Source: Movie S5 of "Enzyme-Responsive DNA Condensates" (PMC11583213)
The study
The authors build cell-free, membrane-less droplets (condensates) from four-armed DNA nanostars. Each nanostar carries a single-stranded anchor strand that can bind a fluorescent RNA or DNA strand. They add nucleic-acid-processing enzymes and film the condensates.

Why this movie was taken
It belongs to a set comparing RNA strands of different lengths (14, 25 and 40 nt). Here a condensate loaded with the 14 nt RNA is filmed with RNase H (50 U/mL), an enzyme that acts on RNA paired with DNA. There are no living cells. Left: bright-field; middle: fluorescence of the labelled RNA (blue; probably Atto 550, the dye given for this strand elsewhere in the paper); right: overlay. Epifluorescence imaging; the paper's experiments were run at 30 °C. Printed clock 0 to 30 min, 31 frames, so about 1 min apart. Scale bar 10 µm. The exact delay between enzyme addition and 0 min is not stated.

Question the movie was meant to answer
Does the RNA signal in the condensate change over time with RNase H, and if so how fast and where, and does the condensate itself change?

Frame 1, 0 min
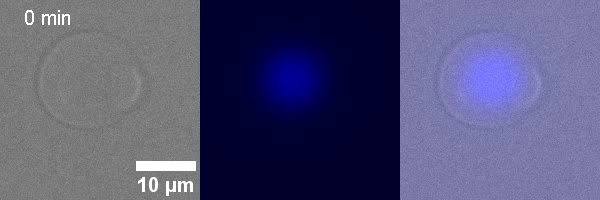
The condensate is a droplet of DNA nanostars: four-armed DNA junctions held together by weak, reversible base pairing, presumably through sticky ends at the arm tips. Each nanostar carries a single-stranded anchor, and the dye-labelled 14 nt RNA pairs with it, so the fluorescence reports where labelled RNA is held. RNase H cuts RNA only within an RNA–DNA hybrid and spares the DNA. It grips about 9–10 base pairs of hybrid (PMC11594918), so a 14 nt guest is only just long enough, and one cut should leave pieces too short to stay paired. These can diffuse out with the dye while the scaffold remains. The experiment therefore tests how fast the enzyme enters this dense network and whether it strips the guest RNA without harming the host.

At 0 min RNase H has probably already digested the droplet's periphery. The round part of the droplet is about 16.5 µm across, with a stretch of rim bulging a further 2 µm or so on one side, yet the RNA signal falls to half its peak across only about 9 µm. In the paper's enzyme-free loading movie of the 14 nt RNA, a fully loaded droplet of similar size glows at half its peak or more across about 85% of its width, so sphere geometry alone does not explain the dark margin. Incomplete loading does not explain it either: RNA entering from outside would leave a dim centre, not a dim edge. The RNA core is centred about 1 µm from the middle of the round part, toward the bulge, which suggests that bulge and droplet are one continuous body being emptied from its whole surface.

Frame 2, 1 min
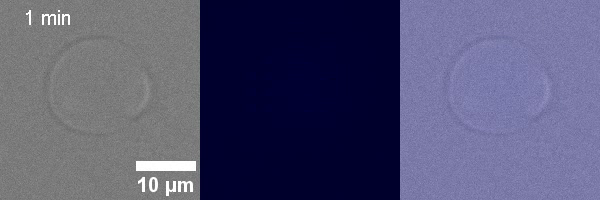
RNase H has probably almost finished stripping the guest RNA from the droplet: the bright core present at 0 min has fallen to about 5% of its starting brightness within a minute. The enzyme must then penetrate the nanostar network to its centre, and the cut, dye-carrying fragments must escape over several micrometres just as quickly, so the mesh seems to hold them only weakly once pairing is lost. The weak trace that remains is spread through the droplet and not kept in a smaller core, as cut fragments on their way out would be, though it is too faint to be sure.

The DNA host survives with the same size and a continuous outline, as expected if the anchor and sticky-end DNA duplexes are not substrates; it only drifts by about 2 µm. Because that outline remains visible, gross defocus or loss of the droplet is unlikely to explain the dark core. Bleaching and spontaneous unbinding are also unlikely: in the paper's enzyme-free movie of the 14 nt RNA, also imaged every minute, droplet signal rises over tens of minutes and then holds a plateau to 120 min. That is a control from a different droplet, and its exposure may differ.

The rapid loss fits digestion from the edge inward. In the companion 25 and 40 nt movies with RNase H, the RNA core can be seen to dim and narrow over 2–3 min; here one-minute sampling misses the front itself.

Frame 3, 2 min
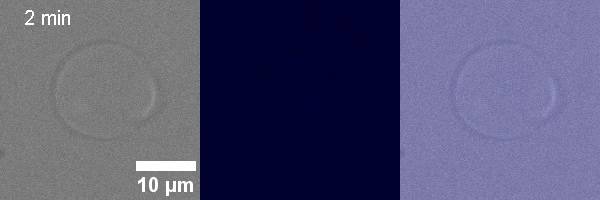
The guest RNA has essentially gone. The faint trace left across the droplet's interior at 1 min has now sunk to about 3% of the starting brightness or less, close to the noise. The droplet shows no recovery, so the emptied anchors are not visibly recapturing labelled RNA. That fits RNase H having cut the 14 nt strands into pieces too short to pair stably again, with the dye-bearing fragments probably diluted into the surrounding solution.

The nanostar host keeps its size and smooth outline, which suggests that losing its guest neither dissolves nor visibly shrinks the network over this minute. The bulging stretch of rim also keeps its height and place on the droplet while the whole droplet drifts by about 1.4 µm. Removing the guest therefore does not visibly loosen the network enough for the bulge to flow back into a round outline.

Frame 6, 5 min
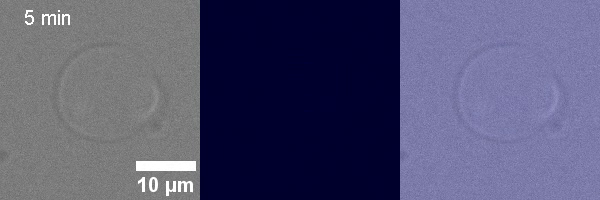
The system has settled into its end state: a DNA droplet without detectable guest RNA. From 2 to 5 min the RNA signal stays at or near background throughout the droplet, with no recovery, so the anchors capture no detectable amount of intact labelled RNA from solution. Any RNase H still active now has little or no visible substrate left.

The nanostar network keeps its diameter of about 16–17 µm and its smooth edge, moving by less than 1 µm. RNase H has therefore caused no visible damage in these minutes, as expected if the sticky-end pairing that holds the network together contains no RNA. It also argues against substantial contaminating DNase activity, though slow damage could still appear later. The bulging stretch of rim persists on the same side.

A small dark body sits beside the rim from 4 min, next to the bulge. It probably came from the solution, since the droplet shows no bud or gap from which it could have separated. A small speck lay about 3 µm outside the droplet at 3 min and is gone from that spot at 4 min, so it may be the same particle arriving by diffusion.

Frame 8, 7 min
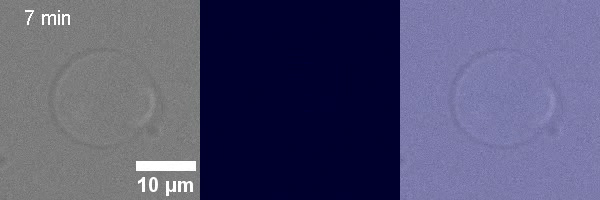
The droplet stays in its stripped state: from 5 to 7 min the RNA signal remains at background, and the nanostar network keeps its diameter of about 16–17 µm and its smooth rim. With no labelled hybrid detectable, nothing visible is left for RNase H to act on, and the DNA junctions and sticky-end contacts show no sign of being attacked. The emptied host is holding together without its guest, as expected if the RNA was only cargo and not part of the scaffold.

The droplet shifts by about 1 µm, but a separate dark speck at the edge of the field moves a similar distance in much the same direction, so this is mostly drift of the whole sample. The small body has stayed beside the rim since 4 min, so it is probably lodged there or resting on the same surface.

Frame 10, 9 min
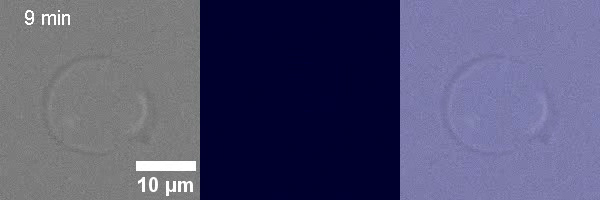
The stripped droplet does not visibly change state: RNA signal stays at background throughout, so eight minutes after the core emptied the anchors still hold no detectable labelled guest. The nanostar network keeps its diameter of about 16–17 µm, so the DNA junctions and sticky-end contacts show no net loss of material.

The droplet moves by about 1.7 µm, about 0.7 µm in the first minute and 1 µm in the next. The small body keeps its place beside the rim, and the separate speck has left the field on the side toward which the droplet is moving. This fits continued drift of the whole sample.

Part of the rim away from the small body becomes harder to trace by 9 min, but with contrast this low, a slight focus change or video compression could explain it, and the remaining arc shows no collapse. A small, faint bright patch lies inside the droplet, about 4.5 µm from its centre, and looks clearer at 9 min. It is not a cavity opened by the enzyme: it has kept the same place in the droplet since 0 min, and a similar stable spot sits in an enzyme-free condensate of the paper. It is probably an old inclusion or a particle on the droplet, and its fixed position suggests that the network around it hardly flows.

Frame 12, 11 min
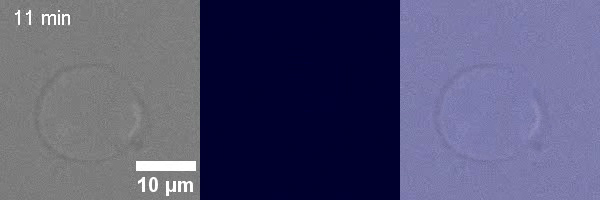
The stripped droplet remains at its end state: RNA signal stays at background at 10 and 11 min, so ten minutes after the core emptied the anchors still hold no detectable labelled guest. The nanostar network shows no measurable swelling or loss, its width staying within about 1 µm of earlier values. That suggests the sticky-end contacts keep the host together without its cargo, and that any contaminating DNase activity is too weak to show by now.

The faint bright patch inside the droplet returns to about the contrast it had before 9 min and stays in the same place. It neither grows nor bursts. In other DNA nanostar droplets, restriction enzymes that cut the scaffold make internal vacuoles that grow and burst (PMC10275875); the absence of any such change here agrees with RNase H leaving the scaffold DNA alone. The poorly defined stretch of rim is still faint, but the arcs on either side keep their curvature, which argues against local collapse.

The droplet and the small body beside it move about 2 µm together, consistent with continued sample drift.

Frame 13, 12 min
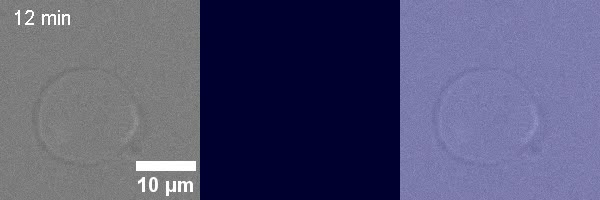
The droplet remains in its stripped end state. RNA signal is still at background, so the anchors hold no detectable labelled guest, and the nanostar network keeps its size within measurement error.

The useful new evidence concerns the stretch of boundary that had been hard to trace since 9 min. It can now be followed again as a weak, smooth arc joining the clearer parts of the rim. The droplet surface was therefore probably continuous all along, with low contrast, focus or video compression hiding it. A real breach resealing within a minute is less likely, because the neighbouring arcs never changed curvature and no material visibly left. This strengthens the view that RNase H removes the guest while sparing the DNA junctions and sticky-end contacts.

The faint bright patch inside the droplet keeps its place and strength, so no cavity is growing. The droplet and the small body beside it shift together by less than 1 µm, in keeping with sample drift.

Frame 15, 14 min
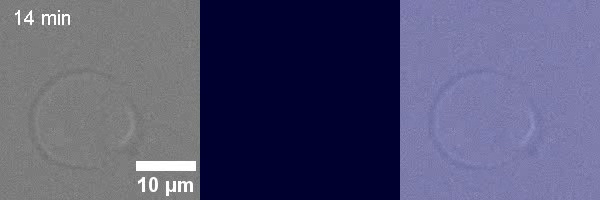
The droplet does not visibly change state. RNA signal stays at background at 13 and 14 min, so the anchors still hold no detectable labelled guest. The nanostar network keeps its diameter of about 16–17 µm and its rounded shape, so about 13 minutes after the core emptied, the DNA junctions and sticky-end contacts show no measurable loss. RNase H, even if still active, appears to have nothing in the scaffold it can cut.

The stretch of rim that could be followed at 12 min fades again at 13 and 14 min, just as fine detail across the whole field is smoothed by video compression. Its coming and going therefore probably reflects image quality and not the droplet surface opening and closing; the clearer arcs on either side keep their curvature.

The droplet and the small body beside it shift together by less than 1 µm, so the body still neither merges with the droplet nor leaves it.

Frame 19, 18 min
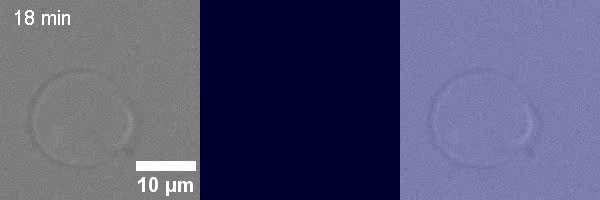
The stripped droplet does not visibly change state. RNA signal stays at background through 18 min, so about 17 minutes after the core emptied the anchors still hold no detectable labelled guest. The nanostar network keeps its width within about 1 µm of earlier values, along with its rounded outline. Slow erosion by RNase H or a contaminating DNase should by now have had more time to show as shrinkage or a ragged rim, and neither appears. The sticky-end contacts therefore probably still hold the host together.

The droplet makes only small back-and-forth shifts and ends with less than 1 µm of net movement, so the earlier sample drift has largely died down. The small body remains against the rim without merging, which suggests it is lodged there or resting on the same surface, though contact alone cannot show what it is made of.

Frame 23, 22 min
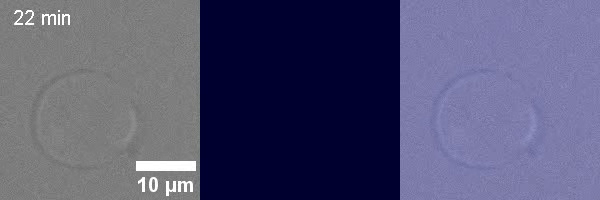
The stripped droplet does not visibly change state between 18 and 22 min. The RNA channel stays at background, so about 21 minutes after the core emptied the anchors still hold no detectable labelled guest. The nanostar network keeps its diameter of about 16–17 µm and its smooth, rounded rim, which again gives no sign that RNase H or a contaminating DNase is eroding the scaffold. An unchanged outline cannot show that every DNA strand is intact, only that enough sticky-end contacts remain to hold the droplet together.

The droplet and the small body at its rim shift together by only about 0.5 µm. The bulging stretch still stands about 2 µm beyond the round outline, ending sharply where the small body sits, and has not relaxed in 22 min. A freely flowing droplet would be expected to round up, so the network probably flows very slowly at this temperature, or the bulge is pinned to the surface. DNA nanostructure droplets are known to turn from liquid to gel on cooling (PMC10044877), so a gel-like, barely flowing host that is still porous to enzyme and fragments would fit.

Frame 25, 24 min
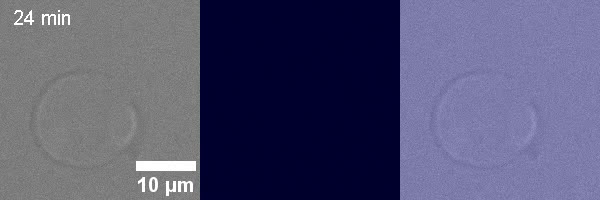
The stripped droplet does not visibly change state between 22 and 24 min. RNA signal stays at background, so about 23 minutes after the core emptied the anchors still hold no detectable labelled guest. The nanostar network keeps its position and its size within about 1 µm, again consistent with RNase H sparing the DNA that holds the host together.

The rim and the small body beside it both look fainter at 24 min. Because they fade together, with no shrinkage or change in curvature, a slight focus or compression change is more likely than the network thinning or the body dissolving.

The extra curved edge carries the same paired light and dark fringes as the main rim and lies close to where that rim should continue. It is therefore probably a slightly bulging stretch of the droplet's own surface, though a fixed neighbour overlapping it in projection cannot be excluded.

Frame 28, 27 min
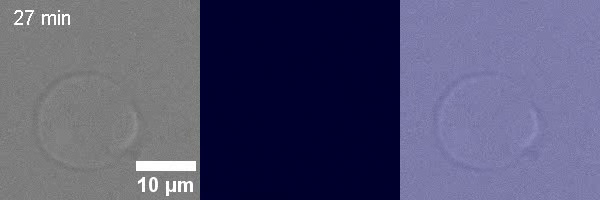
The stripped droplet does not visibly change state between 24 and 27 min. The RNA channel stays at background, so about 26 minutes after the core emptied the anchors still hold no detectable labelled guest.

The nanostar network keeps its rounded outline. The two opposite sides of the rim move the same way by the same small distance, about 0.4 µm, and the droplet's size is unchanged in both directions. This is a slight shift of the whole droplet and not shrinkage. The host therefore still appears to be held together by enough sticky-end contacts, as expected if RNase H finds no RNA in the scaffold.

The small body remains faintly visible beside the rim, and the bulge is still there. The fading at 24 min was therefore not the start of either one dissolving.

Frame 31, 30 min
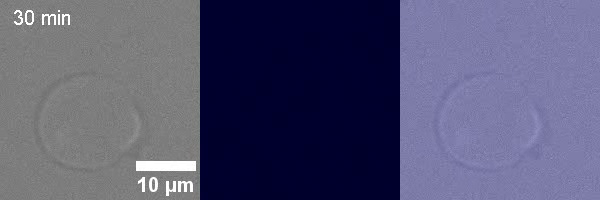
The experiment ends with the droplet still in its stripped state. Between 27 and 30 min the RNA channel stays at background, so about 29 minutes after the core emptied the anchors still hold no detectable labelled guest.

The nanostar network keeps its rounded outline, still about 16 µm across its round part and about 18 µm through the bulge, within about 2% of its size at 0 min. The bulge has not relaxed in 30 min, and the small body is still faintly visible against the rim and has not merged. Both fit a host network that hardly flows.

Over the whole movie, guest and host behave very differently: most of the RNA signal goes within the first minute, while the DNA droplet lasts all 30. This fits RNase H entering the network and cutting the anchor-bound RNA while sparing the DNA contacts that hold the scaffold together. Bleaching or spontaneous loss is unlikely, because the same RNA builds up and then stays in an enzyme-free droplet of the paper through two hours of minute-by-minute imaging, if exposure was similar. The movie does not show whether the anchors can still bind; reloading with fresh RNA would test that.

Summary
The condensate is a droplet of four-armed DNA nanostars, probably held together by weak sticky-end pairing. Each nanostar displays a single-stranded anchor to which the labelled 14 nt RNA pairs. RNase H cuts RNA in such hybrids but spares DNA, so it should release the guest as short fragments and leave the host intact.

At 0 min labelled RNA fills only a central zone about 9 µm wide (at half its peak) in a droplet about 16.5 µm across, most likely because digestion from the outside has already begun. By 1 min the core has fallen to about 5% of its starting brightness, and from 2–3 min it is at or near background. The enzyme has therefore probably reached the centre, and the cut fragments have escaped, within about a minute of the first frame. The RNA signal never returns. The nanostar network keeps its size within about 2% and its outline, including a 2 µm bulge and a faint internal patch, until 30 min, while drifting with the sample, mostly before 14 min. A scaffold without RNA offers RNase H nothing to cut.

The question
The RNA signal does change, and fast: it is bright at 0 min, about 5% at 1 min and undetectable from about 3 to 30 min (video compression hides anything below a few per cent). The exact rate is unresolved, because most of the loss falls between two frames and the delay after enzyme addition is unknown. In the companion movies with RNase H, about 30% of the starting signal is left at 1 min for the 25 nt RNA and about 60% for the 40 nt RNA, so the shortest strand empties fastest, although droplets and start delays differ. As to where, the dark margin at 0 min points to loss from the edge inward; no moving front was captured here, but in those two movies the core visibly narrows and dims. The droplet itself shows no measurable change in size or shape, as 0, 5, 12, 22 and 30 min show. Attributing the loss to RNase H is well supported though not proven: without enzyme, the 14 nt RNA fills a droplet over tens of minutes and stays there for two hours of imaging, which argues against bleaching or spontaneous unbinding if the exposure was similar.

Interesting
1. At 0 min RNA occupies a core with a wide dark margin. RNase H may cut hybrids faster than it diffuses inward, making a digestion front. Incomplete loading would give the opposite pattern: the 40 nt RNA, loading without enzyme, fills the rim first. Fairly sure. Test: confocal imaging every second from before enzyme addition, with catalytically dead RNase H as control.

2. The signal leaves the core within about a minute and no labelled core remains. The network probably holds cut fragments weakly, and short strands may leave faster because one cut is enough to release them. Moderately sure. Test: photobleaching recovery with dye-labelled fragments, matched droplets for each RNA length, and reloading fresh RNA after enzyme removal to see whether the anchors still bind.

3. The bulge persists for 30 min without relaxing, the internal patch keeps its place from the first frame to the last, and a small body that appears at the rim at 4 min never merges. The host may be gel-like at this temperature, porous to enzyme and fragments yet hardly flowing, as DNA droplets become on cooling (PMC10044877); pinning to the surface is the alternative. Low to moderate confidence. Test: label the nanostars, measure their photobleaching recovery at 30 °C, and image the bulge in three dimensions.

